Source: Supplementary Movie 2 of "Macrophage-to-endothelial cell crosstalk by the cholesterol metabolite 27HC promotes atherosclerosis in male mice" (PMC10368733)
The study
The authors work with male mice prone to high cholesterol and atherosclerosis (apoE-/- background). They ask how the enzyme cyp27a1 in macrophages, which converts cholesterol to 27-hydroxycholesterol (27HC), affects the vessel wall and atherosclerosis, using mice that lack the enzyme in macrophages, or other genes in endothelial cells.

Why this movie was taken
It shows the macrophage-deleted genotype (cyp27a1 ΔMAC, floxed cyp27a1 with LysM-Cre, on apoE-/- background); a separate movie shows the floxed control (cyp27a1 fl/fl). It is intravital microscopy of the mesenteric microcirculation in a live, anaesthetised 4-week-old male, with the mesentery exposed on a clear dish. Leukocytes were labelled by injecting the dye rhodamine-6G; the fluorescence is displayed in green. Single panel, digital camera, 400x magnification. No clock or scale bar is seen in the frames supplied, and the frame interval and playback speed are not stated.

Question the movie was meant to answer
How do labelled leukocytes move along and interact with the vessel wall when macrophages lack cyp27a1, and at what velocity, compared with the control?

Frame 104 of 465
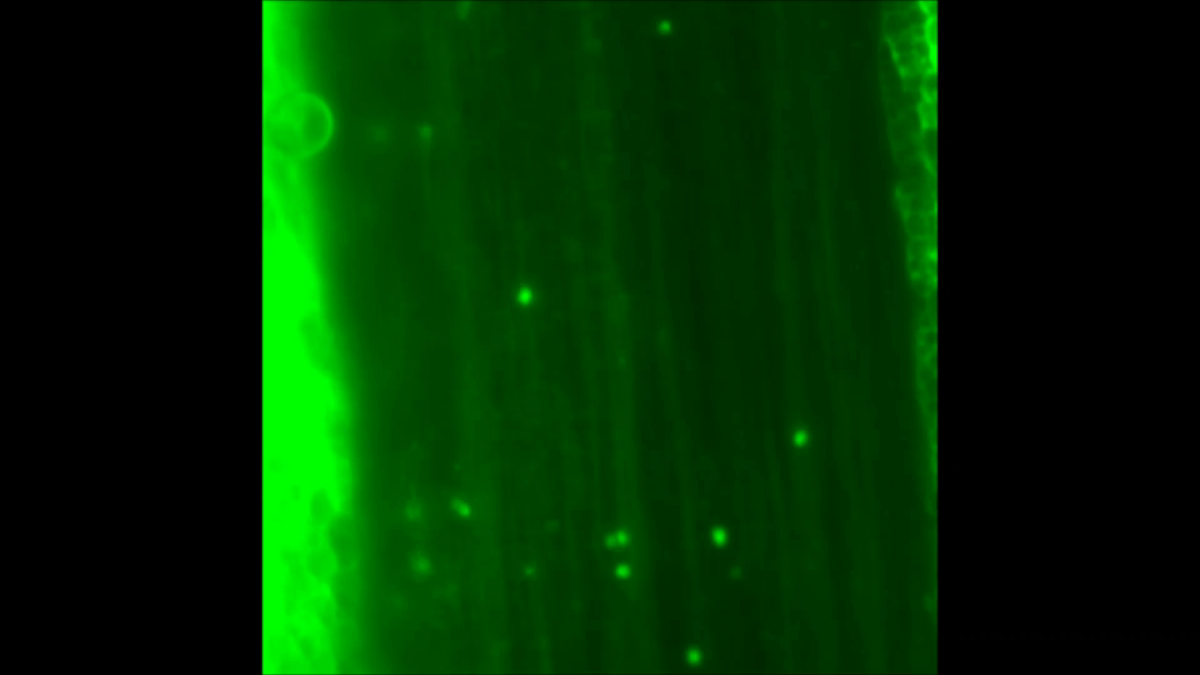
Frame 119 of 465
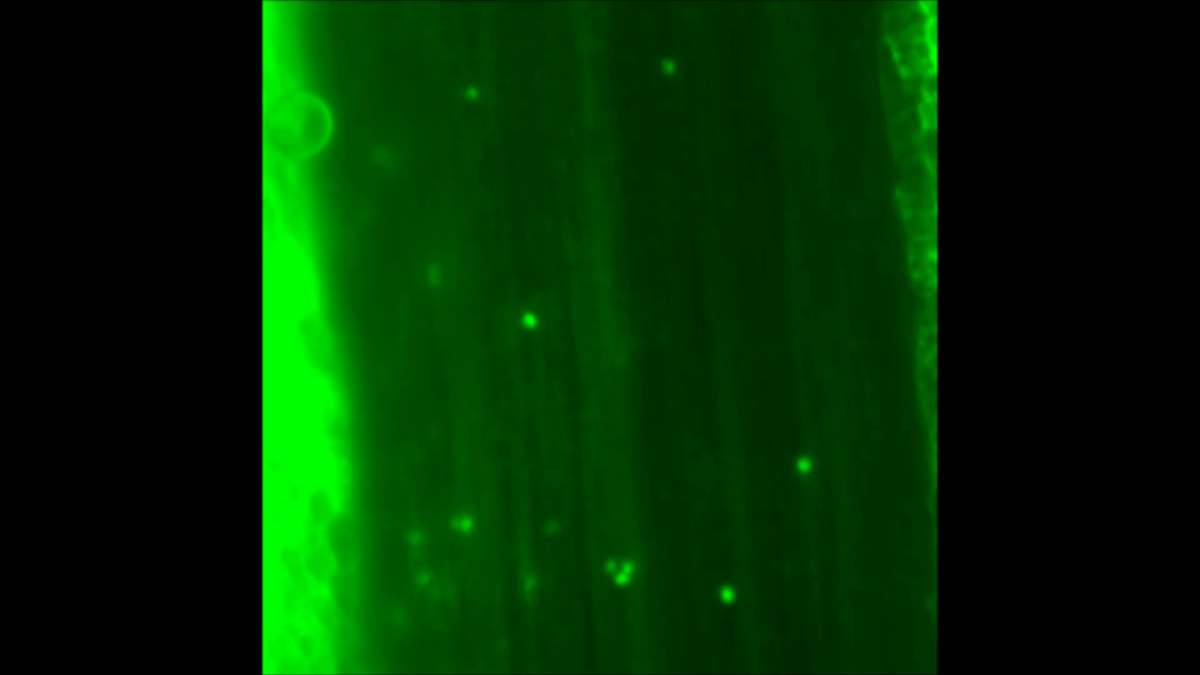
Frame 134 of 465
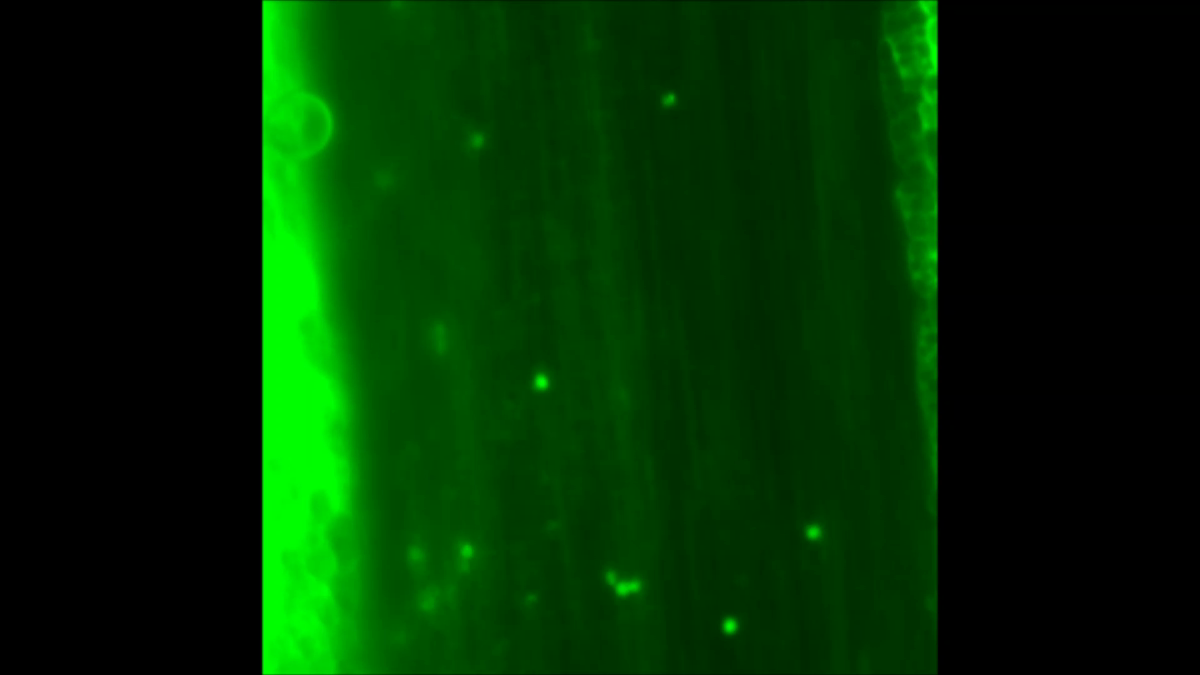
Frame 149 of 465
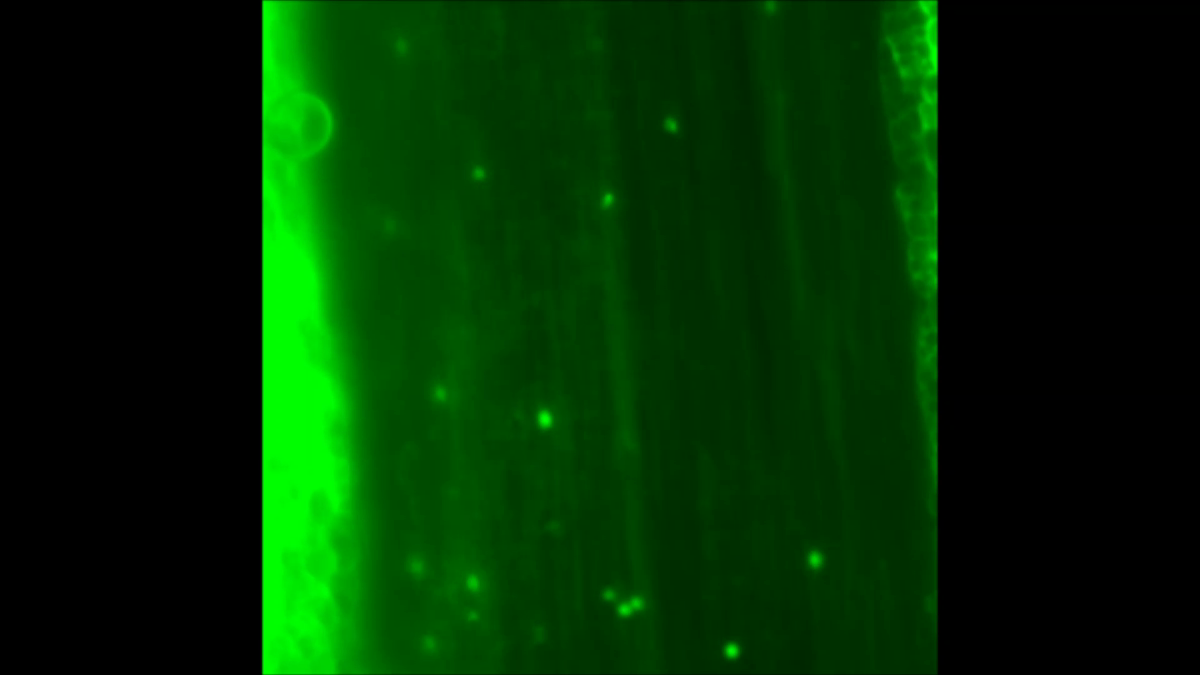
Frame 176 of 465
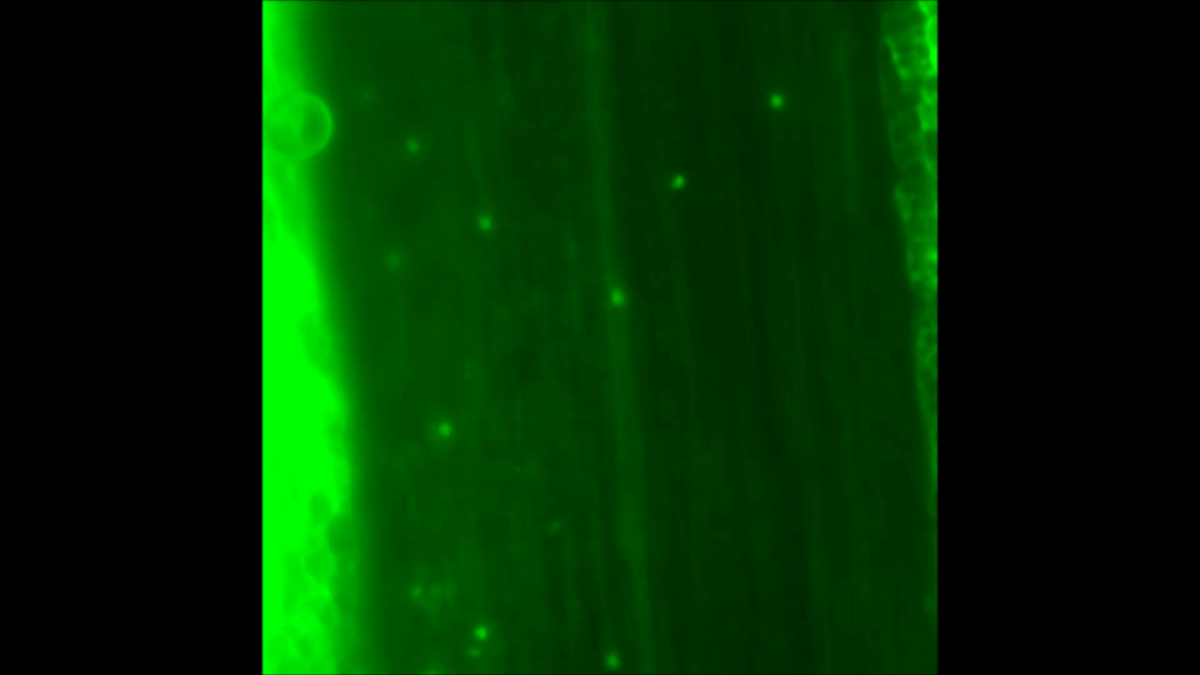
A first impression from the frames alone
Separate rollers creep at one central-lane site and then surge from nearly the same place. Seen: the triad is slow in the downstream central lane (104-149), and its front members smear and leave around 159. More than a hundred frames later, a different leukocyte creeps through the same stretch (275-318) and smears at almost the same position (323). Inference: the slow stretch and its downstream limit may belong to the vessel wall, such as a selectin-rich patch, one endothelial cell and its border, or a local change in shear. This favours a fixed site over crowding alone, because the later roller had no bright partners. There are only two clear passages, so chance is possible.

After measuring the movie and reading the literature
Rolling white cells share wall-fixed slow spots
In one mouse vessel, seven of seven white blood cells that rolled through the same short stretch at different times crept there and then sped up, so something fixed in place, such as a sticky patch of wall or local flow, helps set their pace.

In this vessel, leukocytes rolling through one short stretch slow and then surge at nearly the same place. The cause is untested: there is no stain and no near-wall flow measurement.

The first reader saw a triad creep and leave, and a later cell repeat it. The pixels agree. Each image is shown three times, giving about 155 distinct images, and the tissue edges move by 1.4 px at most. Triad cells creep at 2.6-2.8 px per unique frame and leave at about 15; the later roller goes from 3.9 to over 40. Of all tracked passages through the same strip, 7 of 7 are faster after the place than before it, including four that the reader did not name. A shuffled-profile test puts the strip's strongest slow-to-fast step there (p=0.0095; p=0.03 with the triad counted once). Against this, without the named cells the site is supported only locally (p=0.024) and not over all positions (p=0.47), and the two faint cells speed up little, 1.3 and 1.6 fold.

The wider test does not depend on this site. Among 13 in-focus tracks, pairs that pass within 70 px of each other at different times have similar speed profiles in 12 of 12 cases; beyond 140 px only 7 of 19 are positive. Using isolated cells alone, 9 of 9 are positive, so crowding is not needed, and there is no time synchrony (r=0.025). Adding the out-of-focus left side weakens the result.

Two other vessels were tracked. Within 20 px, 42 of 44 pairs are positive in the control and 26 of 30 in the 27HC-treated mouse, so it is not peculiar to cyp27a1 deletion. Both also show weak field-wide synchrony (r 0.20 and 0.17), so changing flow adds to the variation there, and isolated cells were too few to exclude crowding. Three movies were not tracked.

A sticky endothelial patch fits, as does surface relief or local shear. Strips at x about 200-214 and 466 do the opposite, which argues against narrowing of the whole lumen. The site spans about 85 px, seven or eight leukocyte widths at half maximum, but no scale bar tells whether that is one endothelial cell or more.

The paper plots only mean velocity (Figs 1t and 2b). The nearest paper opened maps adhesion by position in artificial channels; what is left as new is repeated rollers at one place in vivo. Uneven rolling within venules is, from memory, an old idea, so this is a new case of a known kind.

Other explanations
1) Crowding alone. For: the triad travels together. Against: isolated cells in the main movie give 9 of 9 positive pairs; the later roller has only faint passers-by. In Movies 1 and 4, where about half of track points have a close neighbour, crowding cannot be excluded well. As the main cause here about 0.05.
2) Flow changing with time. Against in the main movie: synchrony 0.025, p=0.25. For in Movies 1 and 4: synchrony 0.20 and 0.17, p=0.016, so it contributes there; it does not explain same-place likeness >40 uf apart. Here about 0.03.
3) Local shear, bulging nuclei or wall relief. For: the site spans x about 347-431, several cell widths, and two cells at x 270 also surge. Against a narrowing of the whole lumen: cells at x 200-214 and 466 slow instead. Not separable; about 0.35.
4) A stuck object. Kymograph shows no stationary line at y 565-620 in the strip; effect survives removing static detections. An unlabelled obstacle is possible; about 0.03.
5) Tracking, drift or chance. Drift <=1.4 px; steps visible in raw images. Chance for the general effect about 0.02; for this exact site about 0.1.

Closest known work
Nearest opened: PMC6008471, which maps leukocyte adhesion by position in microfluidic channels and ties it to expansions and flow. Same: place-dependent leukocyte-wall interaction. Differs: adhesion, not rolling speed; artificial channels; geometry as cause. Left as new: repeated passages of different rollers over the same place in a living mesenteric vessel.
PMC7548125 (opened): endothelial selectin clustering and anchoring support rolling; sub-cellular, cultured cells.
PMC11351379 (opened): endothelial activation differs within a microvascular segment in septic lung; fixed tissue, no rolling.
PMC4396399 (opened by keyword, no match): endothelial P-selectin mobilisation promotes rolling.
From memory only, not opened: Ley and colleagues and Sarelius and colleagues on velocity variation and non-uniform adhesion molecules or shear in venules. A lead, which makes the idea ordinary. Nine searches found no identical map.

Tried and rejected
Second surge site near y 215: mixed passages, not claimed. Site test without the named cells: p=0.024 locally, p=0.47 over all positions. Left out-of-focus region: weak and mixed, some pairs strongly negative. A check counted one faint track twice; corrected in a check. Isolated-cell test in Movies 1 and 4: too few pairs at the strict cut. Movie 4 at 20-70 px: no effect (27 of 45, r 0.05, p=0.24). My earlier wording that pulsing flow is ruled out everywhere was too wide: Movies 1 and 4 show weak synchrony. Comparison of genotypes: not possible with one vessel each.

